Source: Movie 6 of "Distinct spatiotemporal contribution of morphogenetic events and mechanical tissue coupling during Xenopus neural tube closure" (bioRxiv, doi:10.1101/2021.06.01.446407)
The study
The authors film living Xenopus laevis embryos at neurula stages by confocal microscopy, track single cells, and use knockdowns and light-triggered ATP release to study how the neural plate and the neighbouring surface ectoderm behave while the neural tube forms.

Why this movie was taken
To compare cells of the rostral (anterior) neural plate with and without Vangl2, a planar cell polarity protein, lowered by a morpholino targeted to the neural plate. Three embryos are shown side by side: control (left) and two Vangl2 morphants (middle and right). Cyan outlines cells; the marker is not named for this movie but is probably membrane-GFP. Labelling does not cover the whole embryo. Small coloured spots and lines near the top of each panel are tracks of individual rostral neural plate cells; the meaning of the individual colours is not given. Frames are 3 min apart, 21 frames, about 1 h. No clock or scale bar is visible in the frames checked.

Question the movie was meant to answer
How do the tracked rostral cells move over this period in each embryo, and does it differ between control and Vangl2 morphants?

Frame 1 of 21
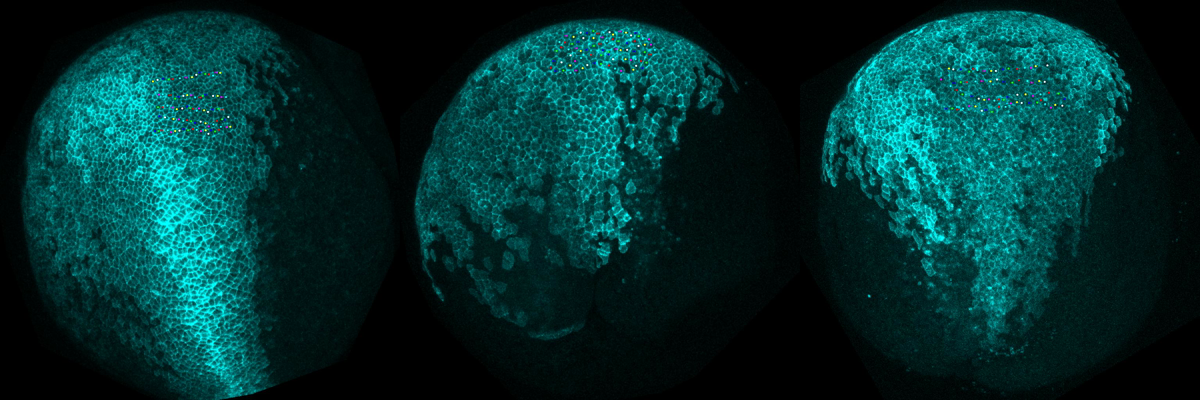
These are three Xenopus embryos at neurula stage, seen from the dorsal side with the head end up. The neural plate is an epithelial sheet that narrows, lengthens and rolls into the neural tube. In vertebrate neural plates generally, cells converge toward the midline by exchanging neighbours, guided by planar cell polarity, while apical actomyosin shrinks their outer faces and bends the sheet. Vangl2 is a core polarity protein, and lowering it is known to impair convergent extension and leave the plate broad and slow to close. The test here is whether rostral cells depend on it as well, since forces from the caudal plate and surrounding ectoderm could also move them.

At the start, the rostral plate is still open in all three embryos: the tracked cells lie across a continuous sheet, with no fused midline. In the control, they form about five mediolateral rows of tightly joined polygonal cells, whose apical faces look smaller than those of the bright cells further caudal. This may reflect early constriction or a regional difference. Scattered cells at the label's edges reflect mosaic inheritance, so these edges do not mark the plate border. One frame shows no movement; the rows are the baseline for measuring convergence and rostrocaudal displacement.

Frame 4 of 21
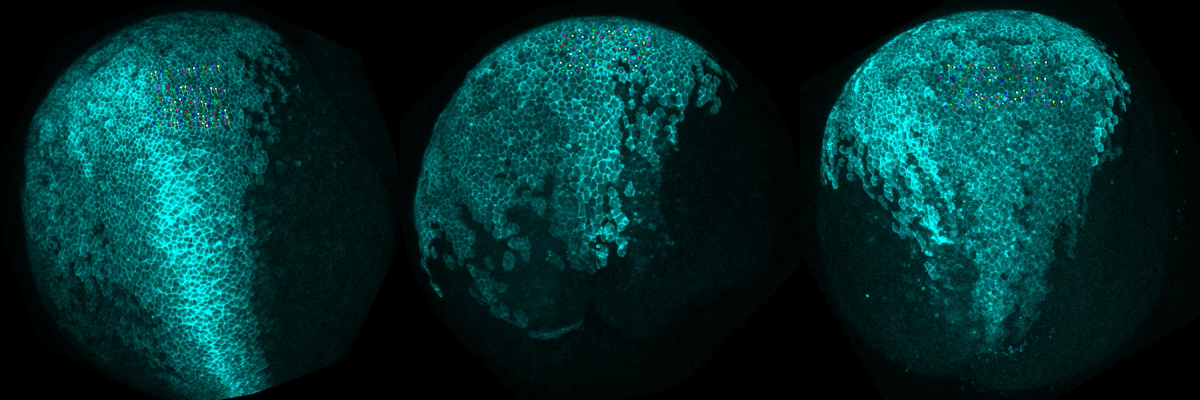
The control's rostral neural plate is moving toward the head as a coherent sheet. Over about 9 minutes its tracked cells advance steadily by roughly one and a half small-cell diameters, leaving short trails behind them. Midline cells just caudal to the block move as far, but this displacement fades caudally and vanishes near the tail end of the plate, while the labelled lateral flank moves only about a third as much. This gradient argues against drift of the whole embryo and means that the caudal plate is lengthening behind the block.

The rows keep about the same spacing and width, so there is no clear convergence or elongation within this block yet. The cells are probably carried along through their junctions, most simply by the plate extending caudally, although tension further rostrally or some crawling by the cells themselves is not excluded.

In the middle Vangl2 morphant the tracked cells hardly move. In the other they shift rostrally by about half a cell, less than half the control's advance. Caudal midline cells in both morphants instead begin to slip toward the tail. This fits a need for Vangl2 in rostral displacement, but the interval is short and the middle embryo's cells lie near the curved edge, where foreshortening hides movement. None of the plates has visibly begun to close.

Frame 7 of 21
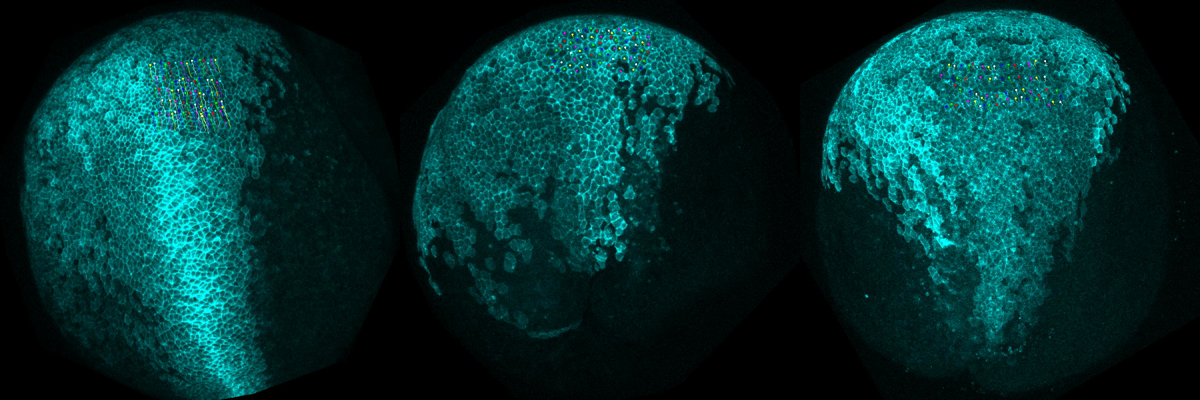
The control's rostral plate keeps advancing toward the head at a steady rate, with no pause or burst. Its tracked cells gain another one to two small-cell diameters and keep their row order, as expected for a connected epithelium carried together rather than cells migrating singly. The caudal rows already cover about 1.4 times the projected distance of the leading row, so the block shortens by about 5% along the body axis, while cells along one lateral edge, especially caudally, veer inward and narrow it by about 3%. The narrowing hints at convergence, but this patch is not extending; much of the shortening may be foreshortening as the leading cells tilt over the head.

The larger, brighter midline cells behind the block also move rostrally, almost as fast next to it and progressively more slowly toward the tail. The caudal plate is therefore lengthening, and its lateral cells are moving in toward the midline. This is the pattern expected of convergent extension carrying the rostral plate forward, although rostral pulling could produce a similar speed gradient.

In both Vangl2 morphants the tracked cells make almost no net advance in this interval, so the gap with the control widens, while their caudal midline cells keep moving toward the tail. This strengthens the case that Vangl2 supports rostral displacement, without showing whether these cells need it themselves. All three plates remain open.

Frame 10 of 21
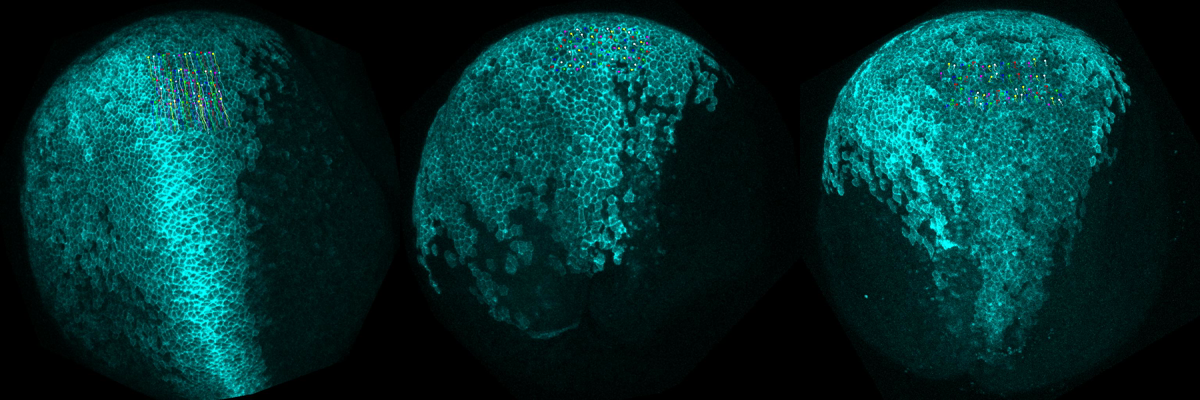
The control's rostral plate is still being carried toward the head as one sheet. Its caudal rows continue to cover about 1.4 times the projected distance of the leading row, so the tracked block loses another 6% of its visible length and is now about 12% shorter than at the start, with only 1 to 2% further narrowing. The patch is not extending. Its compaction is probably mostly apparent: on a roughly spherical embryo, leading cells that move over the curve of the head at the same surface speed would seem to slow by about this much.

Behind the block the midline continues to lengthen. Many cells there are elongated across the axis, as converging cells often are, and lateral cells keep moving medially. Passive stretching by a pull from the head should instead draw cells out along the axis, so active convergent extension is the better explanation for the lengthening.

In both Vangl2 morphants, tracked cells remain almost in place, with no comparable trails or compression, and about 27 minutes makes a brief pause unlikely. The morphant plates are not immobile, however. Their caudal midline cells have moved one to two cell diameters toward the tail while flanking cells drift medially, so some convergent extension persists, but it displaces caudal rather than rostral tissue. A local Vangl2 role in the rostral cells remains possible.

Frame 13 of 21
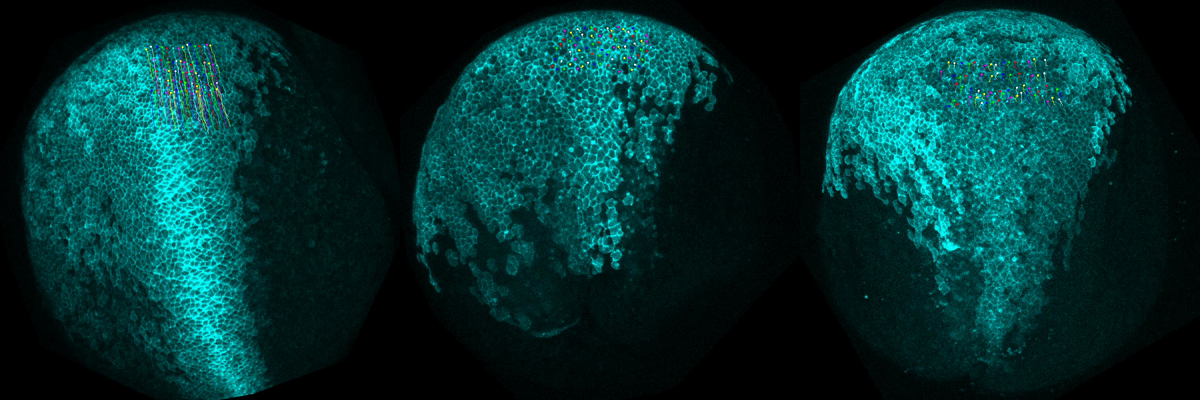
The control's rostral plate keeps travelling toward the head as a connected sheet, its tracked cells gaining roughly another one to two small-cell diameters without a pause. Their trails stay nearly parallel and neighbours largely keep their order, so carriage by the surrounding tissue explains the movement better than cells changing places. The caudal rows still outpace the leading row, now by only about a fifth in projection, and the block shortens by about 4% more. Its caudal end also narrows slightly while its leading edge keeps its width, so the weak convergence seen earlier persists there.

Since the patch shrinks along one axis without widening along the other, its visible area is falling. Apical constriction or crowding from behind would do this, but the tilt of the sheet over the head's curve is enough to account for most of the axial shortening, so neither needs to be invoked.

In both Vangl2 morphants the tracked cells remain almost in place after about 36 minutes, having gained at most about one cell diameter, which indicates a sustained failure to advance. Neither morphant's plate, nor the control's, has visibly closed.

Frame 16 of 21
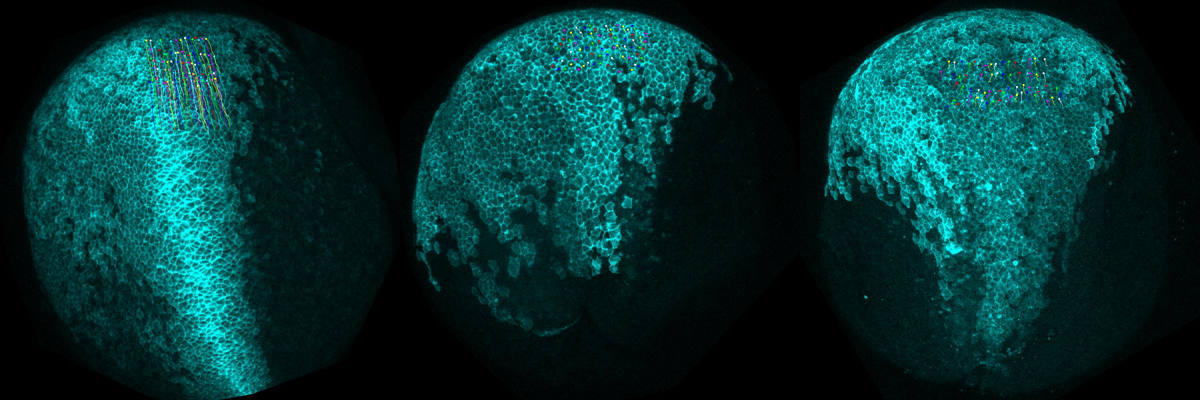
The control's rostral plate continues toward the head without slowing overall, its leading cells gaining nearly one and a half small-cell diameters and its caudal rows about two. They keep their order and nearly parallel paths, so tissue-level carriage still fits better than neighbour exchange within this patch. The block nevertheless narrows by about another 4%, mostly caudally, so its caudal part is probably being drawn into the convergence behind it. Its visible length falls by about 9%, most of which the curve of the head can explain.

Labelled cells on the lateral flank also move headward, by roughly half to three quarters as much, and midline cells at the tail end of the plate stay almost still. Rolling of the whole embryo would not leave that caudal tissue in place, so the lengthening between the two lies in the plate itself.

Many midline cells caudal to the block are elongated across the axis, the shape expected of cells undergoing convergent extension. In the Vangl2 morphants, midline cells look larger and, if anything, are slightly elongated along the axis. That probably reflects weaker polarised intercalation, which in other work on the Xenopus neural plate depends on planar cell polarity [PMC6115189], and it would generate less push rostrally. Tracked cells in both morphants still make almost no further advance after about 45 minutes, while their caudal midline cells lie two to four cell diameters tailward of their starting points. All three plates remain open.

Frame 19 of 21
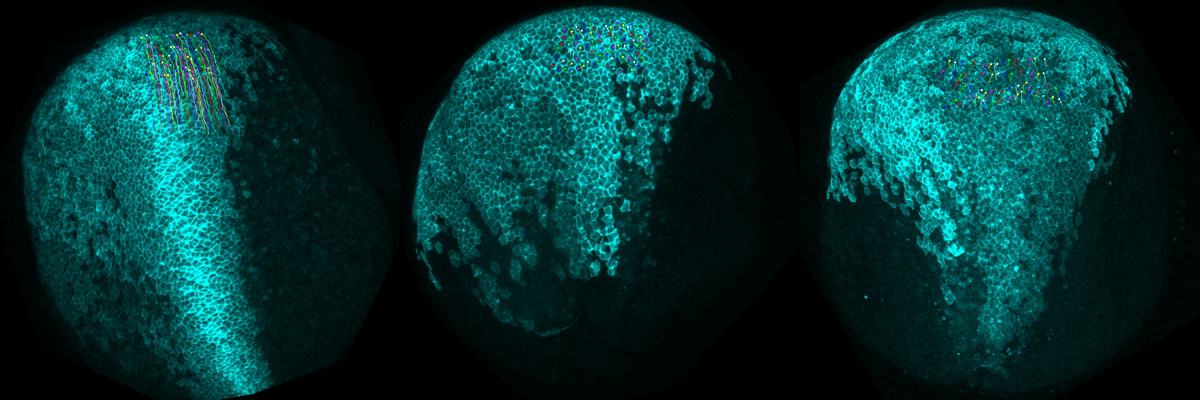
The control's rostral plate goes on moving headward, but it is slowing. Tracked cells gain about one small-cell diameter over these 9 minutes, against nearly two in the previous interval; the leading row covers less projected distance than the caudal rows, partly because it now lies well over the curve of the head. Labelled ectoderm beside the block follows, by roughly half as much.

Over the last 3 minutes the tracked cells shift by only about a fifth of a cell diameter, roughly a third of their earlier pace. The slowing is shared: midline cells behind the block slow as well, lateral cells almost stop, and cells at the tail end of the plate slip back slightly. Either the drive on the whole sheet has weakened or a small shift of the embryo or an uneven recording interval is subtracting from the movement; these frames cannot separate them. A block of this tissue acting alone would not slow its flanks, so this is not a local arrest of the rostral cells.

Both Vangl2 morphants show almost no further advance after about 54 minutes, and their plates remain open. The failure is therefore sustained. It is consistent with less push from caudal convergent extension, but plate-wide knockdown cannot exclude a local Vangl2 role in the rostral cells.

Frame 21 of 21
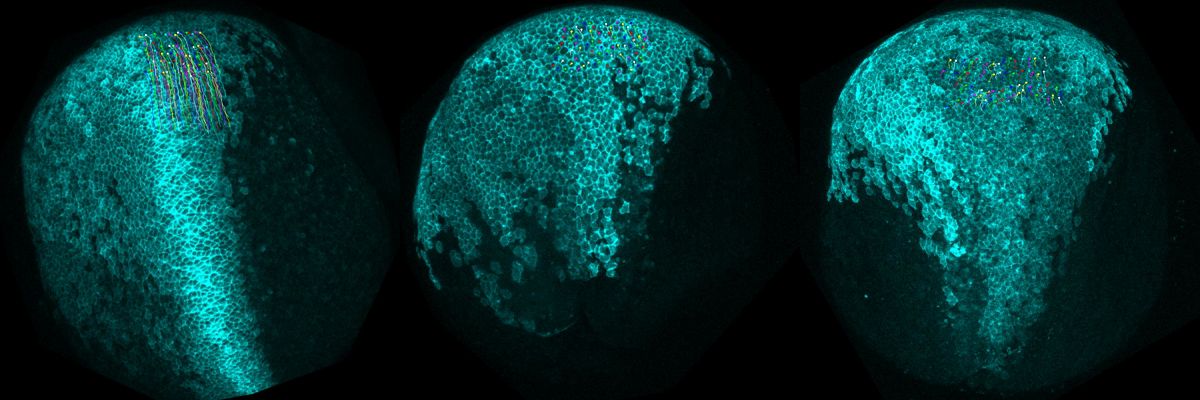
The control's rostral plate is still creeping headward, but it has not regained its earlier pace: tracked cells gain well under half a small-cell diameter over the last 6 minutes, about a third of the speed kept up for most of the hour. The slowdown is therefore sustained over three successive frames and shared by the surrounding sheet. The caudal rows still gain a little more than the leading row, mainly as foreshortening over the head would predict.

Over the hour, tracked cells have travelled roughly nine small-cell diameters in the leading row and eleven to twelve in the caudal rows, in order and on nearly parallel paths, as expected of a sheet carried through its junctions. The visible block is about 30% shorter and about 12% narrower than at the start; curvature can explain the shortening, but the narrowing, strongest caudally, is probably real convergence.

In the middle Vangl2 morphant, most tracked cells have moved less than one cell diameter and the foremost just over one. In the other, trails reach one to two cell diameters and almost all point headward, so the movement is short rather than disordered; only cells at the lateral ends of the caudal rows shift toward the midline. All three plates stay open. Sustained rostral displacement therefore appears to need Vangl2, probably through caudal convergent extension, although a local requirement remains untested here.

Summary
The neural plate is a junction-linked epithelium, so convergence and lengthening in one region can displace another. Over 60 min, the control's rostral plate moved headward as a sheet, its tracked cells travelling roughly nine (leading row) to eleven or twelve (caudal rows) small-cell diameters on nearly parallel paths and largely in order. The visible patch shortened by about 30% along the axis and narrowed by about 12%; the head's curvature can account for the shortening. From about 51 min the whole control sheet slowed to about a third of its earlier pace, without stopping.

Caudal to the patch, headward speed was near zero at the tail end of the plate and rose steadily toward the head, lateral cells moved medially, and midline cells were elongated across the axis. The caudal plate narrowed by about a fifth to a quarter as it lengthened. A push from caudal convergent extension is therefore the likeliest driver, though rostral pulling may contribute. The lateral flank also moved headward from the start, but less.

In both Vangl2 morphants, rostral cells stayed almost in place, while the caudal midline moved tailward by about three to five cell diameters and flanking cells drifted medially. Convergent extension was thus reduced and displaced tissue the other way, rather than being absent. No plate visibly closed.

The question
Control rostral cells move headward on long, parallel paths, whereas those in both Vangl2 morphants make very little advance. Most of the middle morphant's cells move less than one cell diameter, the foremost just over one. The other's trails reach one to two cell diameters, nearly all headward. The difference is visible by frame 4, plain by frame 7 and sustained through frame 21; control paths are about six to twelve times longer as projected.

The movie answers this clearly in direction and approximate size for these three embryos. It answers the cause only partly: knockdown spans the plate, and there is one control. Viewing angles also differ, and foreshortening near the middle morphant's edge could hide some movement.

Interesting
1. The control patch seems to compact along the axis, yet a spherical correction makes the leading and caudal rows travel about equally far. The patch is probably carried with little axial strain, so apical constriction need not be invoked. Confidence is moderate, because the embryo's true shape is unknown. Measuring apical areas on the curved surface in 3D, with a myosin reporter, would test this.

2. Caudal midline cells stretch across the axis in the control but are larger and slightly elongated along the axis in both morphants. Weaker polarised intercalation caudally could remove the rostral push. Confidence is moderate for shape and low for cause. Counting neighbour exchanges, limiting Vangl2 knockdown to caudal or rostral plate, and cutting between them would separate push from local need.

3. The morphants' plates still lengthen, but the still point lies near the rostral patch and the caudal midline moves toward the tail; in the control the still point is caudal and the head end moves. Residual extension may come partly from the underlying somitic mesoderm, whose convergent extension was normal in other Vangl2 neural-plate morphants [PMC9868421]. Confidence is high for the tailward movement and low for its cause, since viewing angle and stage may differ. Filming plate and mesoderm together in matched views would test it.

